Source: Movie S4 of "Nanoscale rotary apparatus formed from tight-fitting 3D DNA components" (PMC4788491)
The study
The authors build a nanoscale device from multilayer DNA origami: a rotor unit held between two clamp elements that form a bearing. They test how the rotor behaves in single particles. There are no cells; everything is synthetic DNA.

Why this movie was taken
It is a single-particle fluorescence recording of the version whose rotor lever is extended with a 430 nm DNA filament. Six cyanine-5 dyes at the lever tip give the only signal (greyscale, brighter means more light); the rest of the device is unlabelled. The bearing carries ten biotins for attachment to a NeutrAvidin-coated, PEG-passivated coverslip. Imaged in total internal reflection (TIRF) mode with 5 mM MgCl2 at about 20°C, 50 ms exposure per frame, 1500 frames recorded. Single panel, a 23 by 23 pixel crop around one particle. No clock or scale bar is known to be in the frames, and pixel size is not stated. The file has many repeated frames, so its playback timing is uncertain.

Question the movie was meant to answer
How do the position and shape of the lever-tip signal behave from frame to frame, if they change at all?

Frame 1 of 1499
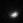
The system is a synthetic rotary joint made of DNA: a rotor unit sits between two origami clamp elements, which should hold it in place by their fit while leaving it free to turn. It has no motor and no fuel is described, so any turning would be driven by thermal collisions with water, with no preferred direction expected. The bearing is meant to be fixed to the coverslip through biotin and NeutrAvidin, and the 430 nm filament carries the rotor's angle out to a distance that light microscopy can resolve. The filament also adds viscous drag, which slows rotation toward camera speed. The experiment asks whether the tip stays put, wobbles, sweeps an arc or hops between preferred angles.

In this exposure the six Cy5 dyes are emitting, and the tip gives one compact, slanted patch to one side of the crop's middle, where the unlabelled bearing probably lies. The tip therefore spent most of these 50 ms within a limited region rather than spreading its light around a full circle. The elongation may mean that it swung during the exposure, although coarse pixels and compression could also distort the spot. One frame cannot distinguish a mobile rotor from a stuck one.

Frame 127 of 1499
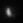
The rotor is mobile: its lever swings back and forth around the bearing, fast enough to cover a large angle within one exposure. From the near side, where the tip started, it crosses repeatedly between the two flanks and also passes over the far side, tightening there once into a bright patch. In between, its light spreads into curved bands: a U of roughly half a circle, and once an open ring of about three quarters of a circle around a dark centre. A fixed radius with changing angle is what a held but turning joint should give, and it argues against a particle drifting or detaching. The bands are dim because the same dyes share their photons along the path; the total light barely changes, so no dye appears to be lost.

Thermal motion probably suffices. The blur and the rapid loss of angle both fit free diffusion with a typical swing of about 1.5 radians per 50 ms, and exposures only three movie frames apart already show almost unrelated angles. Compact patches are therefore expected by chance, without any holding. The lever reaches every side, but a closed turn is not resolved, nor is any consistent direction. The tip now lies along one flank, called the first flank below, and the elongation in the first frame looks like motion blur.

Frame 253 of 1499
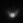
The rotor keeps reversing, with no steady turning direction, and in this stretch its lever favours the near side. Its tip crosses to the opposite flank, lies there in several bows, returns to the first flank, and also passes over the far side a few times, the side it occupies least here. It ends on the near side, where most of its light collects while two faint arms curve up toward both flanks, so the lever visited roughly half a circle in one exposure but spent most of that time in between.

Some exposures show a brighter and a weaker patch joined by a dimmer bridge. Six dyes share one tip and the total light stays constant, so this is one lever dividing its time between angles. A freely diffusing lever that reverses by chance leaves such shapes too, so they do not by themselves show friction or contacts between rotor and clamps. The angle changes almost completely within three movie frames, so the lever is not being held for long anywhere. The visits to the far side rule out a hard stop there; its low share may be chance or a shallow preference.

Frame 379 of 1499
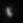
The rotor still reaches every side of the bearing, so the clamps do not confine it to a half circle. The tip lies repeatedly on the far side as a compact patch or a bow, returns to the near side, and sweeps along either flank. One exposure holds a stronger lobe on the near side and a weaker arc over the far side. In another its light forms a dim, open ring of roughly three quarters of a circle, passing through the far side, as happened once before. No angle therefore acts as a hard stop.

Together these exposures cover essentially every angle around one dark centre, as expected for a lever turning about a fixed pivot. Light is shared more evenly around the circle than in the last stretch, which suggests that the earlier preference for the near side was largely chance. The tip now lies in a short arc along the first flank. Wide sweeps alternating with narrow ones are what thermal diffusion over a single exposure should give. A complete revolution in one exposure is not seen, and the angle changes too much between exposures to assign a direction.

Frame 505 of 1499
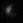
The rotor keeps diffusing back and forth, but its reporter changes: the tip abruptly loses about a third of its total light early in this stretch and does not regain it. The drop occurs within three movie frames, just before frame 400, and the summed light then holds near a new level through frame 505, whatever the lever's angle. The loss matches two of the six Cy5 dyes, so near-simultaneous bleaching is the likely cause; stepwise drops in summed light are how dyes are counted in other single-molecule work (PMC8336786). A long dark state is possible but would have to last throughout. A tip moving away from the coverslip should vary with the lever rather than make one lasting step.

The dye loss does not alter the motion. The lever still gives compact patches on both flanks and the near side, U-shaped sweeps between the flanks, and bows across the far side, all around the same pivot. It ends on the first flank with a faint arm toward the near side. The final dimness therefore has two causes: fewer emitting dyes, and their light spread along the path. Returns to the first flank occur among visits to every other side, so they give only weak evidence for a preferred angle.

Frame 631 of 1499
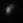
The rotor keeps turning back and forth about the same pivot, and its lever still has full access to the circle. From the first flank the tip appears on the opposite flank, gathers into compact patches on the near and far sides, and returns along the first flank. These patches look bright because the light is concentrated, but the summed light stays at the lower level reached earlier. The lost dyes have not recovered, which strengthens bleaching over brief blinking.

One dim exposure holds a stronger lobe on the near side and a weaker arc over the far side, faintly linked along the opposite flank; a later one splits between similar sides. The lever probably crossed quickly between two longer stays, although the blocky weak lobes could be partly a compression residue. The tip now lies mostly on the first flank again, with a faint arm curving over the far side. It is found somewhat more often between the first flank and the far side here, but it leaves within a few exposures each time. Any preferred angle is therefore shallow, and thermal diffusion readily carries the lever across the rest of the circle.

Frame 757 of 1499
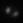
The rotor keeps diffusing about its pivot, and here one exposure catches its lever in two orientations about 145° apart. Through this stretch the tip gathers into bright patches on the far side, both flanks and the near side, and spreads into crescents along either flank. Its light then splits between the first flank and a place between the near side and the opposite flank, across a dark centre.

The two lobes together give about as much light as the single patches of this stretch, so one tip sharing its time fits much better than a second particle. The faint bridge curves along the near side, so the lever probably crossed there quickly between two longer stays, although blending of neighbouring exposures in the movie file could mimic this. Other paired lobes in this stretch lie at different angles, and narrow patches occur on every side. That argues against two fixed holding positions: reversals of a freely diffusing lever can leave paired lobes wherever they happen. Summed light stays on the same reduced level, so no further dye is lost up to this point.

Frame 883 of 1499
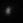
The rotor keeps diffusing back and forth while its tip loses more light, in a second abrupt step shortly after frame 757. Summed light falls by about a quarter, to half of its starting level, and stays there through frame 883. That matches one more bleached Cy5, leaving the signal expected from three of six dyes. The later patches are compact and stand out, but they do not regain the lost light.

The motion is not visibly affected. The lever now links the two flanks by way of the far side, whereas the previous paired exposure showed a faint link along the near side. The tip's light forms two dim lobes joined by a faint arch over the far side, gathers into a crescent on the first flank, caps the far side with an arm down the other flank, and tightens there into a patch. Another arch spans the far side, and one exposure spreads along the near side to both flanks. It ends in a compact patch on the first flank. Links by both routes argue against a hard stop on either side, as expected for a joint whose clamps hold the rotor without fixing its angle. Direction and any full revolution remain unresolved.

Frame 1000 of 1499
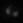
The rotor still samples its whole circle by thermal diffusion, with a modest excess of time on the first flank. The tip starts there, visits the near side, the far side and the other flank many times, and repeatedly reappears on the first flank: about half of its light falls in the three-eighths of the circle centred there. In one exposure light reaches nearly all the way round a dark centre, the closest approach to a closed ring so far, although optical blur and compression help to fill its gaps.

Now its light splits into two lobes, about 130° apart: one on the first flank, one between the near side and the other flank. Together they give about the same light as the single patch just before, which strengthens the reading of one tip sharing its time. Little light lies between them, so the crossing was probably quick and its route is unclear; blending of exposures in the file could mimic this. The angle is almost forgotten within three movie frames, so the excess on the first flank means a shallow bias at most, perhaps from clamp or surface contact, and chance is not excluded. Summed light stays near half of its starting level, with no further dye step, and the common pivot indicates that the bearing still holds.

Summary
The device is a passive rotary joint: clamp elements hold a DNA rotor by fit, and collisions with water turn it. The 430 nm lever carries Cy5 at its tip, so the light reports the rotor's angle around an unlabelled, surface-held pivot. No fuel is described.

From the first few frames the tip swung between both flanks of the pivot and over the far side, with an open ring of roughly three quarters of a circle before frame 127 and another near frame 358. Bows, compact patches and paired lobes then alternated throughout, around a pivot that stayed put. The joint therefore stayed mobile and held together, and the frames after 1000 show the same behaviour. The reporter did change: summed light fell by about a third just before frame 400 and again near frame 766, to half of its starting level, which fits the successive loss of two and then one of the six dyes. The file has almost as many frames as were recorded and the sampled frames are all different, so one frame is probably one 50 ms exposure. Frame 1000 would then fall near 50 s and the dye losses near 20 and 38 s.

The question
The position and shape of the tip signal both change repeatedly. The patch moves around a common centre (compare frames 1 and 505), spreads into an arc when the lever swings within an exposure (frame 253), and splits when the lever probably occupies two angles in succession (frames 757 and 1000). All orientations were visited, with only a modest excess on one flank.

The movie answers clearly that the lever is mobile around a fixed pivot and can reach the whole circle. Its motion fits free rotational diffusion of about 20–30 rad² per second: angles three frames apart are almost unrelated, and no net direction is detectable. This agrees with other unpowered DNA origami rotors, which turn without bias (PMC8654862, PMC9300469). A closed turn within one exposure is not resolved, and the angle changes too much between sampled exposures to follow individual revolutions.

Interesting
1. Preferred angles are weak here. The most and least occupied eighths of the circle differ by about 1.5–1.7 times, roughly half the thermal energy kT, and partly within chance. In a sibling recording from the same paper (Movie S5) the light instead concentrates at two nearly opposite orientations, with a difference of three to four times. Energy minima about one kT deep, or pauses set by the bearing, are known in other DNA origami rotors (PMC11066961, PMC8654862). Particles may therefore differ in how smoothly their bearing or surface lets them turn. Angle histograms from many particles, with changed magnesium or surface passivation, would test this.

2. The paired lobes at frames 757 and 1000 lie at similar angles, but others, such as those at frames 346, 619 and 700, do not. A simulated freely diffusing lever also gives compact patches and paired lobes; the movie has about twice as many pairs (some 6% against 3% of exposures). Brief friction could explain the excess, with low confidence, because noise and compression could too. Shorter exposures would separate holding from chance.

3. The light falls in two lasting steps to two thirds and then one half. Bleaching is the likely cause, because both drops occur at all angles and are not reversed. The first step removes the light of two dyes almost at once. Whether they bleached independently or one event affected both cannot be told from this single tip; many particles would show whether double steps are common.

